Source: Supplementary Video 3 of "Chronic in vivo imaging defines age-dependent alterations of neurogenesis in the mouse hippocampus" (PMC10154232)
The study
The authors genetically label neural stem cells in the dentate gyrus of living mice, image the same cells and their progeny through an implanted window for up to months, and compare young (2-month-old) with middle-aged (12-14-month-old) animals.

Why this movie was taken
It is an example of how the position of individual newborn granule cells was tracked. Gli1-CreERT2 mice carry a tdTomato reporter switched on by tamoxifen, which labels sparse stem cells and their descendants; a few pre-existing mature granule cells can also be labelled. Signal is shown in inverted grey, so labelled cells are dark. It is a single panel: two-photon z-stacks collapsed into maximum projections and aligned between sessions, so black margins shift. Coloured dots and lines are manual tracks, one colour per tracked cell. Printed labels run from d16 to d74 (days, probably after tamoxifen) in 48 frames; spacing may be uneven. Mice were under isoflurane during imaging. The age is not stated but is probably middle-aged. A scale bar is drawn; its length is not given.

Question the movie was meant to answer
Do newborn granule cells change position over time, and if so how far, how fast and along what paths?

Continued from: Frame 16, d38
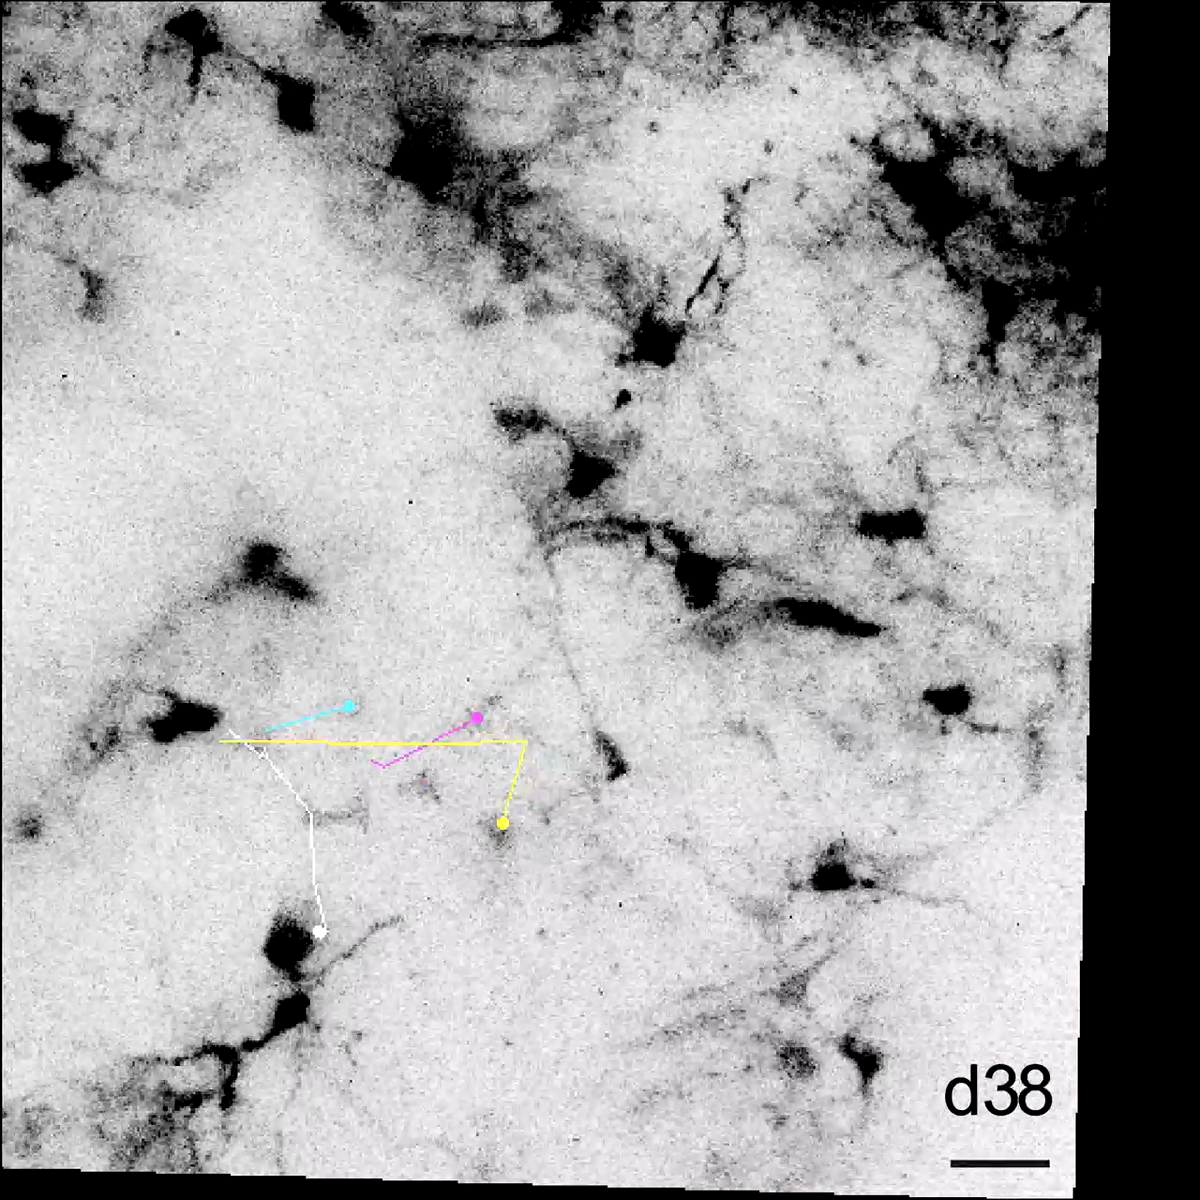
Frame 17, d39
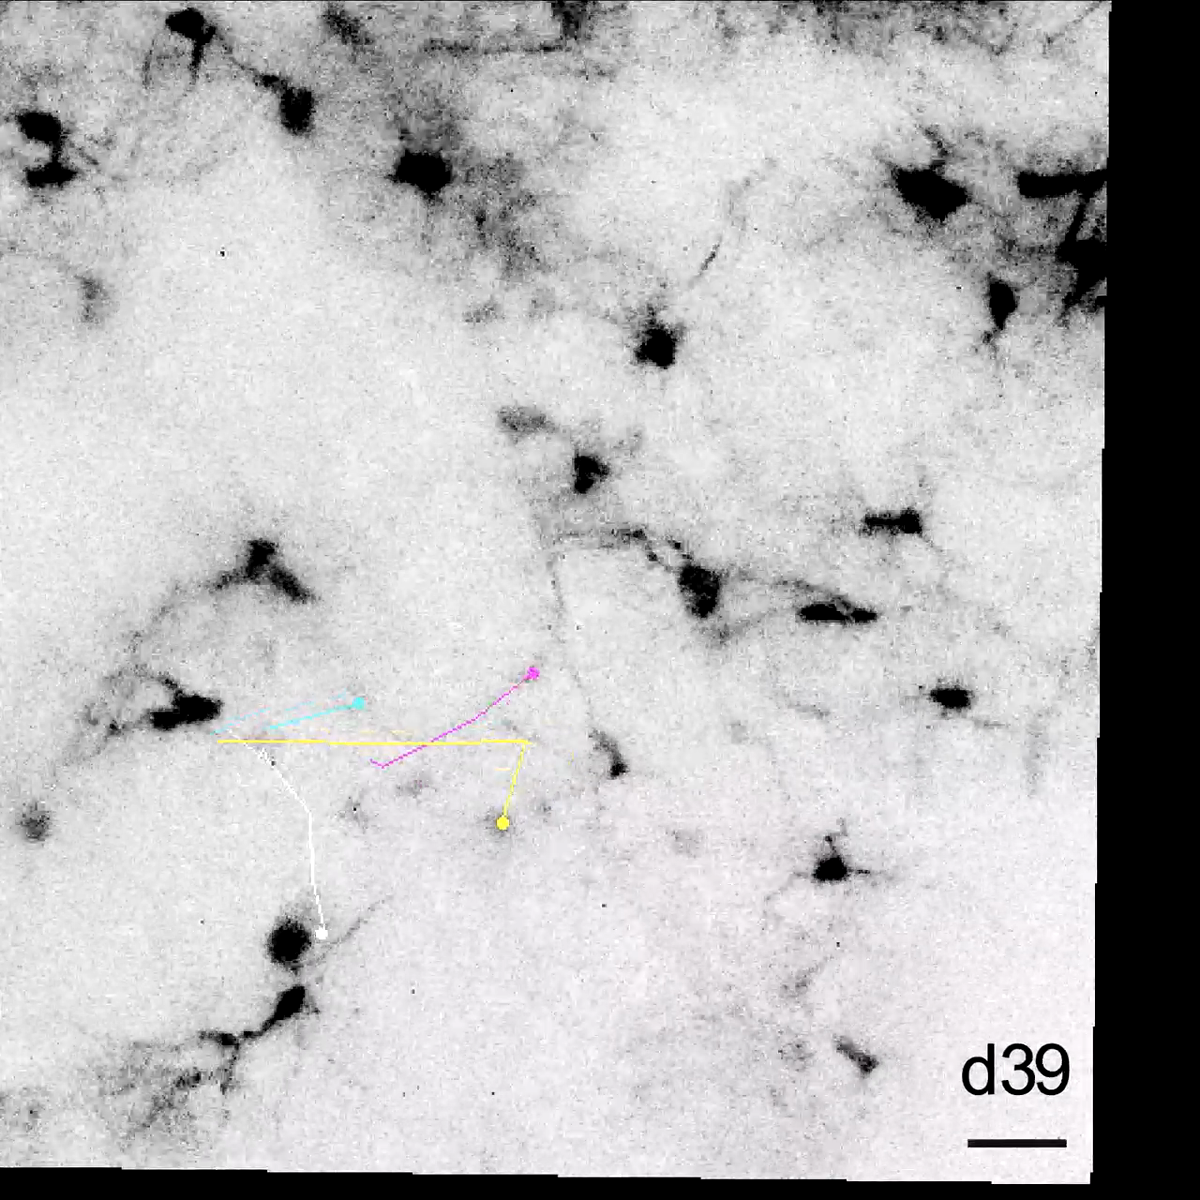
The two later-born cells have now fallen out of step: one is still migrating while its probable sibling has paused. The cell first tracked at d36 advances about another three-quarters of a bar on nearly the same heading, so it has covered almost two bars in two days. The cell that left the first daughter's old position hardly shifts, and the parent and the earlier pair hold still. Such independent stopping suggests each neuroblast controls its own movement, although local contacts could also halt it.

The moving cell ends close to the thin process of an untracked neighbour. It may be using a nearby substrate, but contact cannot be judged in a depth projection. Its soma remains barely visible, and a weak untracked profile persists near its starting point, so the match is still provisional.

Fine processes and a small compact body near an untracked soma fade as the whole session looks dimmer, so this is not evidence of retraction or cell death.

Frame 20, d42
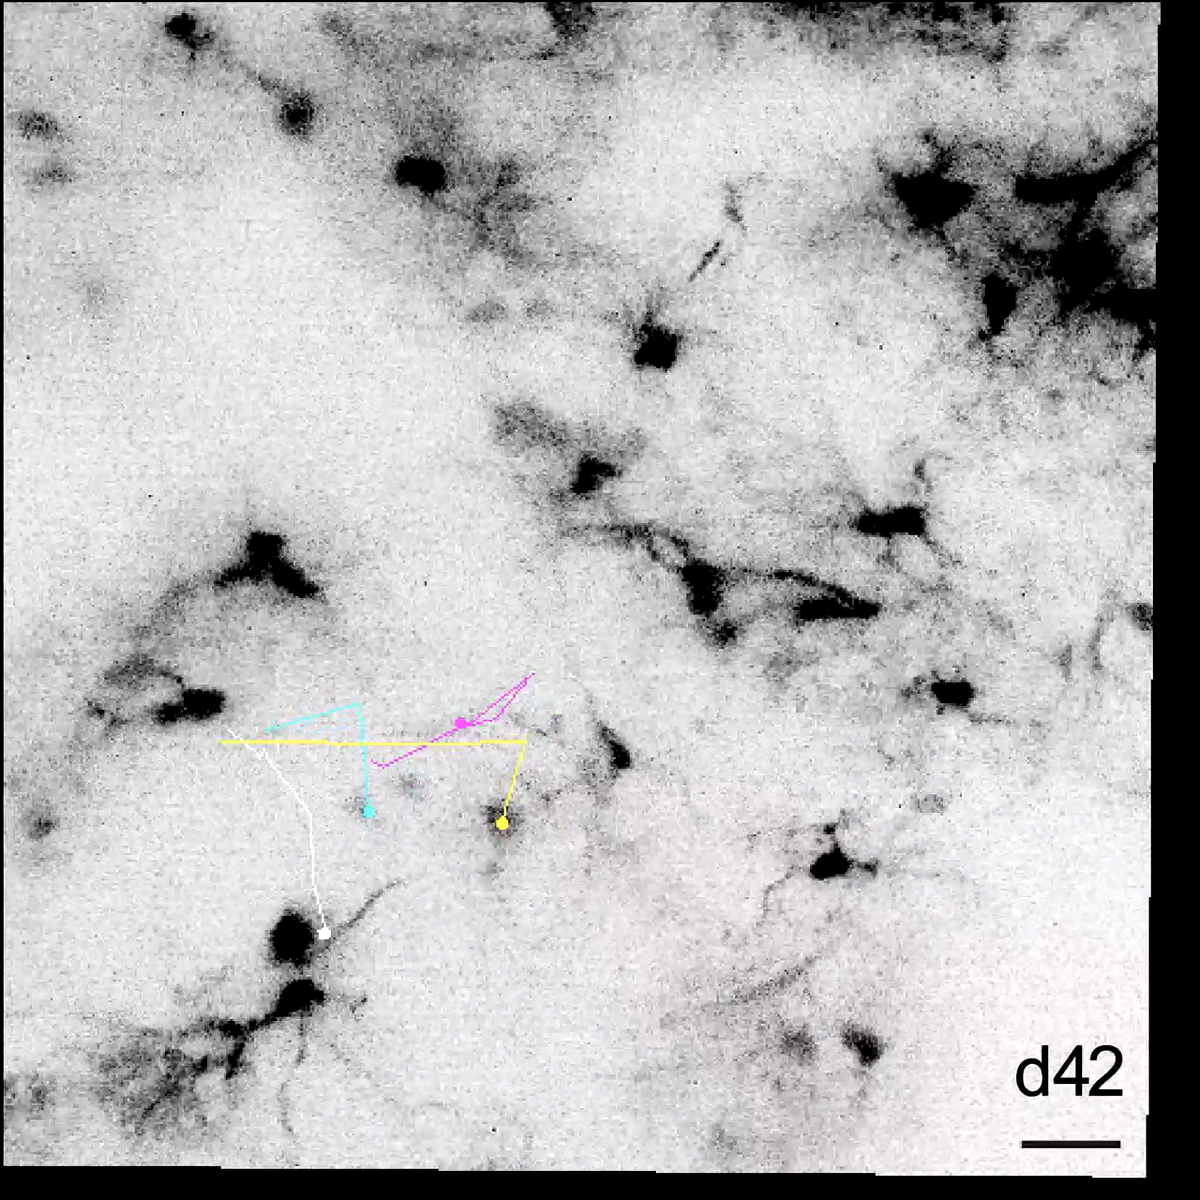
The two later-born cells appear to be exploring rather than moving steadily outward, but both matches are weak. The cell first tracked at d36 reverses, backing along its own path by about half a bar by d40 and a third more by d41, then stops. It therefore did not stay at the neighbour's thin process, so that process now looks less likely to have been its lasting guide. Its probable sibling holds through d40, then turns sharply and moves just over one bar by d41. However, a faint body already lay near that endpoint at d39 and d40, while the track was still elsewhere, so the turn may be a reassignment between cells rather than a day's travel. A second faint, untracked body about half a bar away stays put throughout.

The earlier pair stays put. The second cell's soma has become clearer, with short fuzzy processes by d42, so early dendrite growth is plausible. The thin process beside the first daughter stands out more, but it predates her arrival and is probably the bright neighbour's. The parent persists in place.

Beside a stem-like cell in the central cluster, a compact untracked soma condenses by d42 where earlier sessions showed only diffuse signal. It may be a new daughter. Top-edge somata fade only at d42, probably from sampling depth.

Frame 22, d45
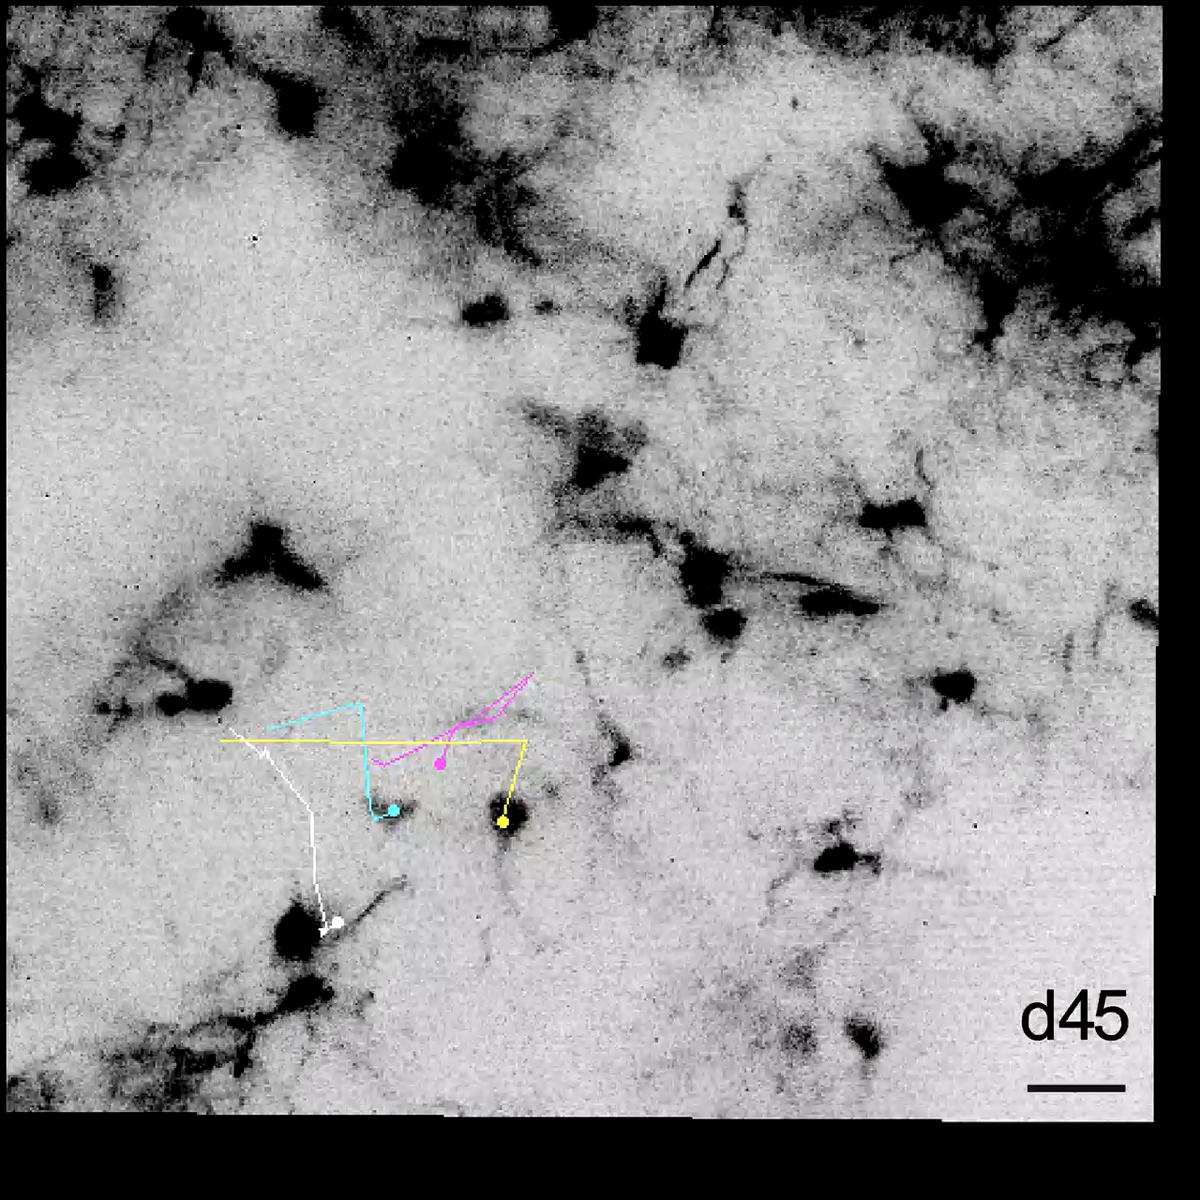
The second newborn cell now looks like a settled immature granule neuron. Its soma has not moved since d32, and by d45 it stands out as a compact, strongly tdTomato-positive body with a thin process about one bar long, where only short fuzz was visible at d42. This strengthens the case for differentiation, with the process probably an early dendrite. Part of the gain is contrast, because somata and background across the field darken at d45 and the cell was still weak in the dimmer d43 session.

The later-born pair is still being repositioned, but in smaller steps. The cell first tracked at d36 barely shifts by d43, then leaves its old path and ends almost half a bar from its d42 position. Its sibling nudges sideways by about a quarter bar onto an elongated soma that is now distinct. The faint untracked body that lay beside it through d43 is no longer seen at d45 despite the stronger signal. Either of the weak bodies could therefore be the cell now marked, so a soma is more secure here than its path.

The compact soma beside the central stem-like cell is now strongly labelled, and another weak one appears next to it, supporting local addition of cells. The first daughter shifts only slightly along the persistent thin process, too little to separate from alignment error. The parent remains in place.

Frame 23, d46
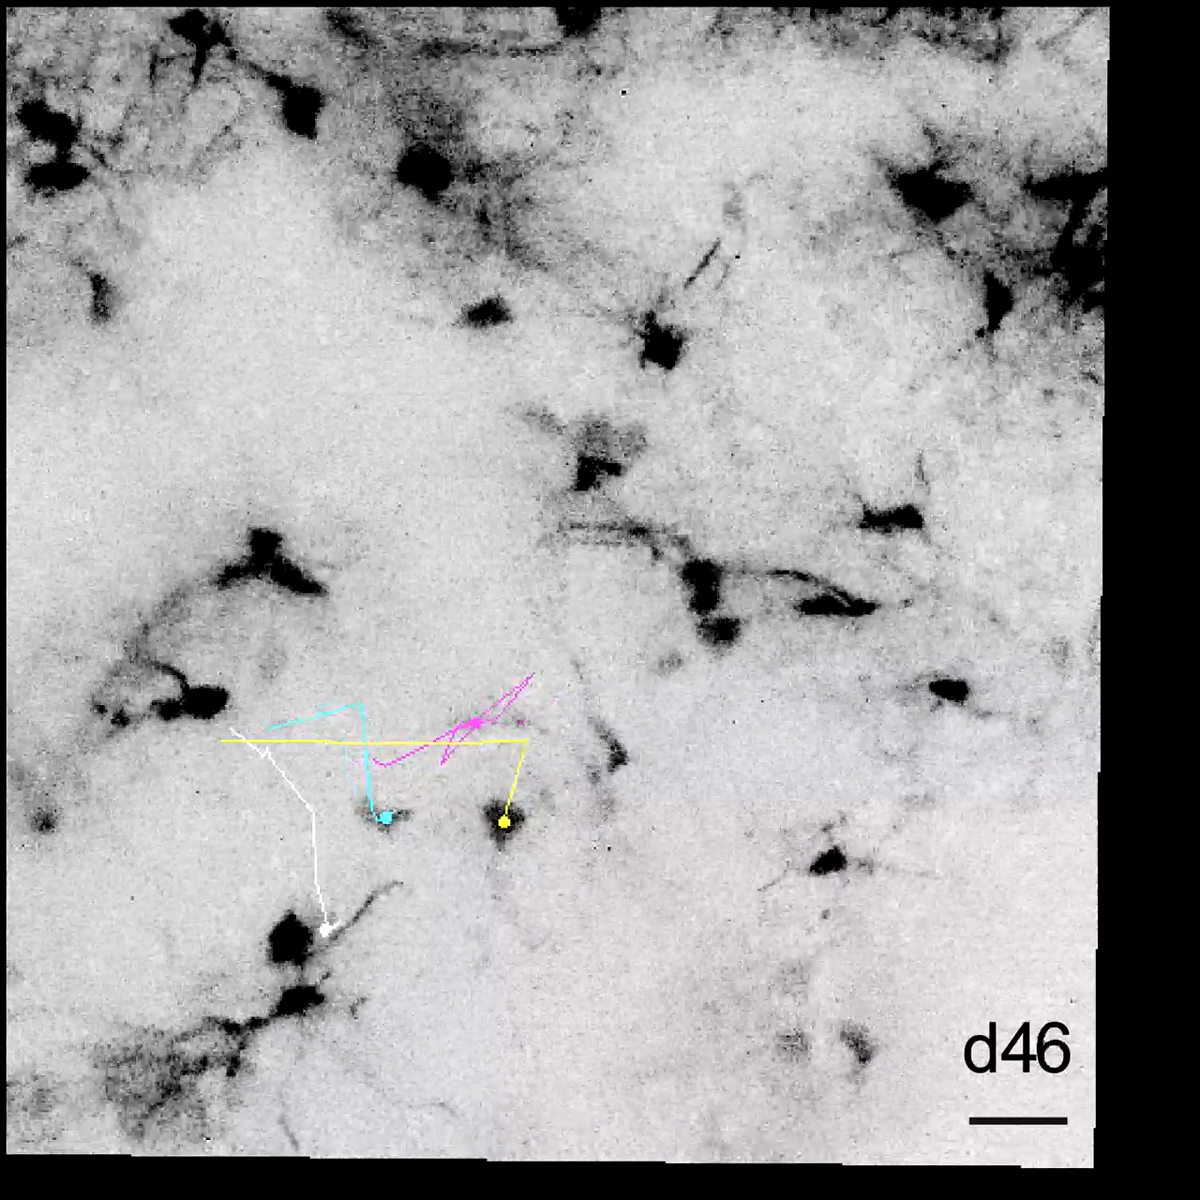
The later-born cells have separated in behaviour: only the one first tracked at d36 is still clearly changing position. It undoes its d45 excursion, moving about half a bar back toward its old path and ending close to its d42 position. Such local back-and-forth suits a neuroblast probing its surroundings before settling, but no distinct soma stands out under its marker, so the track may instead be switching between weak profiles.

Its sibling and the first daughter shift by only about a tenth of a bar, in the same direction as the untracked soma beside the first daughter. That shared offset points to residual tissue alignment, and the first daughter's small d45 move was probably the same effect.

The second cell holds its place, now for two weeks. Its soma and thin process look weaker than at d45, but signal is lower across the field, so retraction is not indicated. The parent stays put.

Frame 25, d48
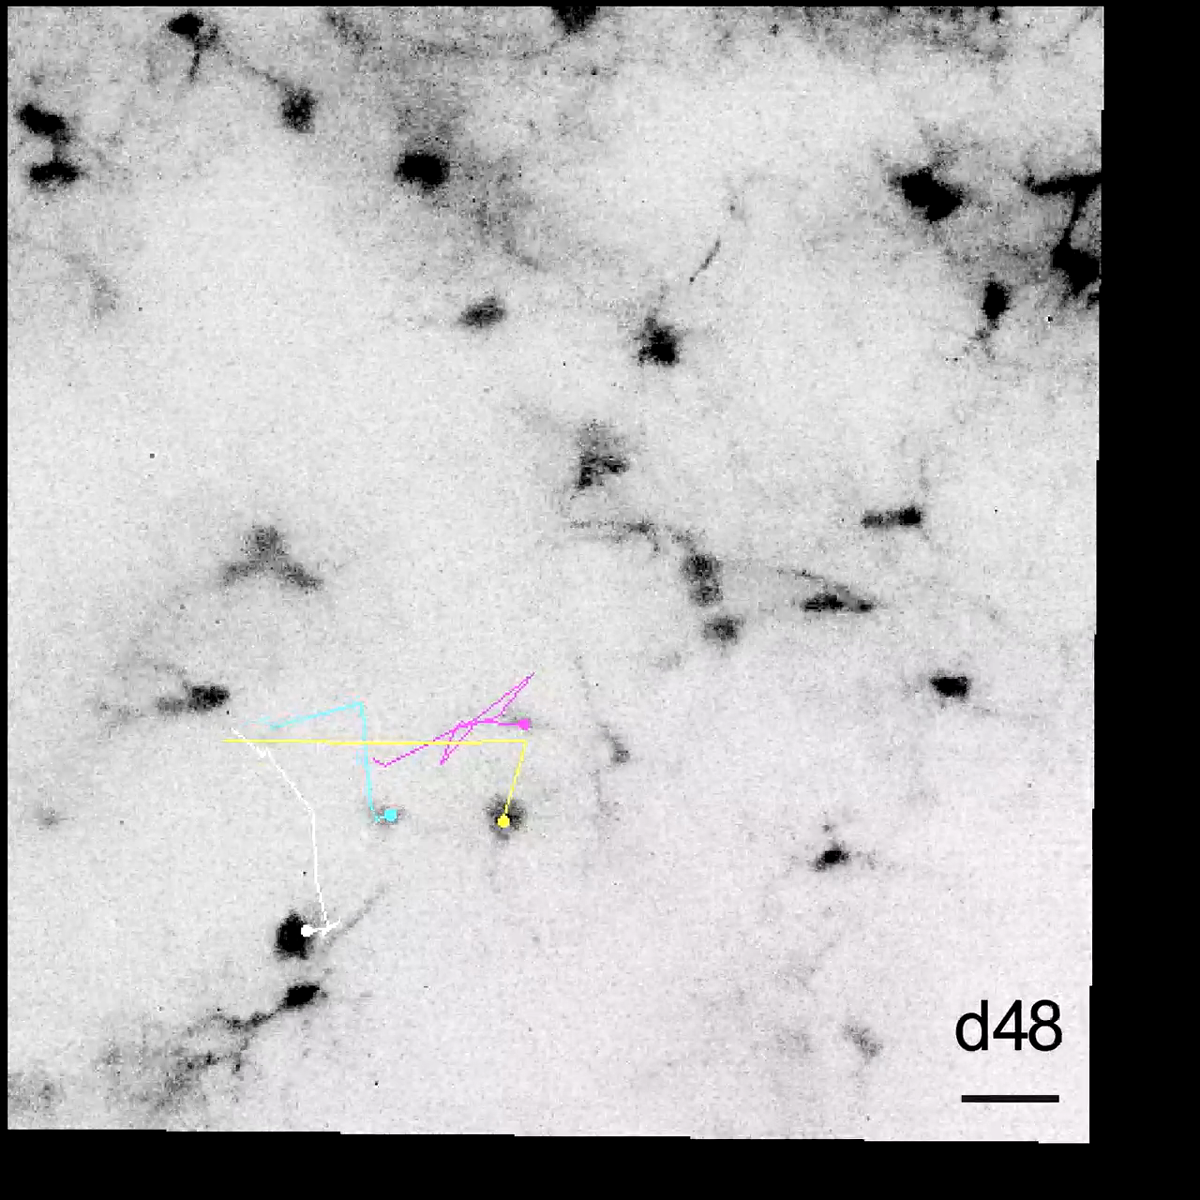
The later-born cell first tracked at d36 is still repositioning, while the other newborn cells stay largely settled. It shifts by nearly half a bar by d47, then holds through d48, ending beside the bend in the second cell's old path. This fits a short burst and pause. However, a faint profile already lay near that endpoint at d46, so the track may instead have been reassigned, and the cell's earlier back-and-forth remains equally uncertain.

The first daughter's marker moves about a fifth of a bar onto the edge of the bright neighbouring soma by d47, then stays. That soma does not move with it, so alignment alone is an unlikely cause. Either the daughter nestled closer or the two overlapping bodies were separated differently by the tracker.

The second cell and the sibling hold position. The parent and the touching pair pale at d48 but keep their places and outlines, as do many cells in this dimmer session, so neither stem-cell loss nor process retraction is indicated.

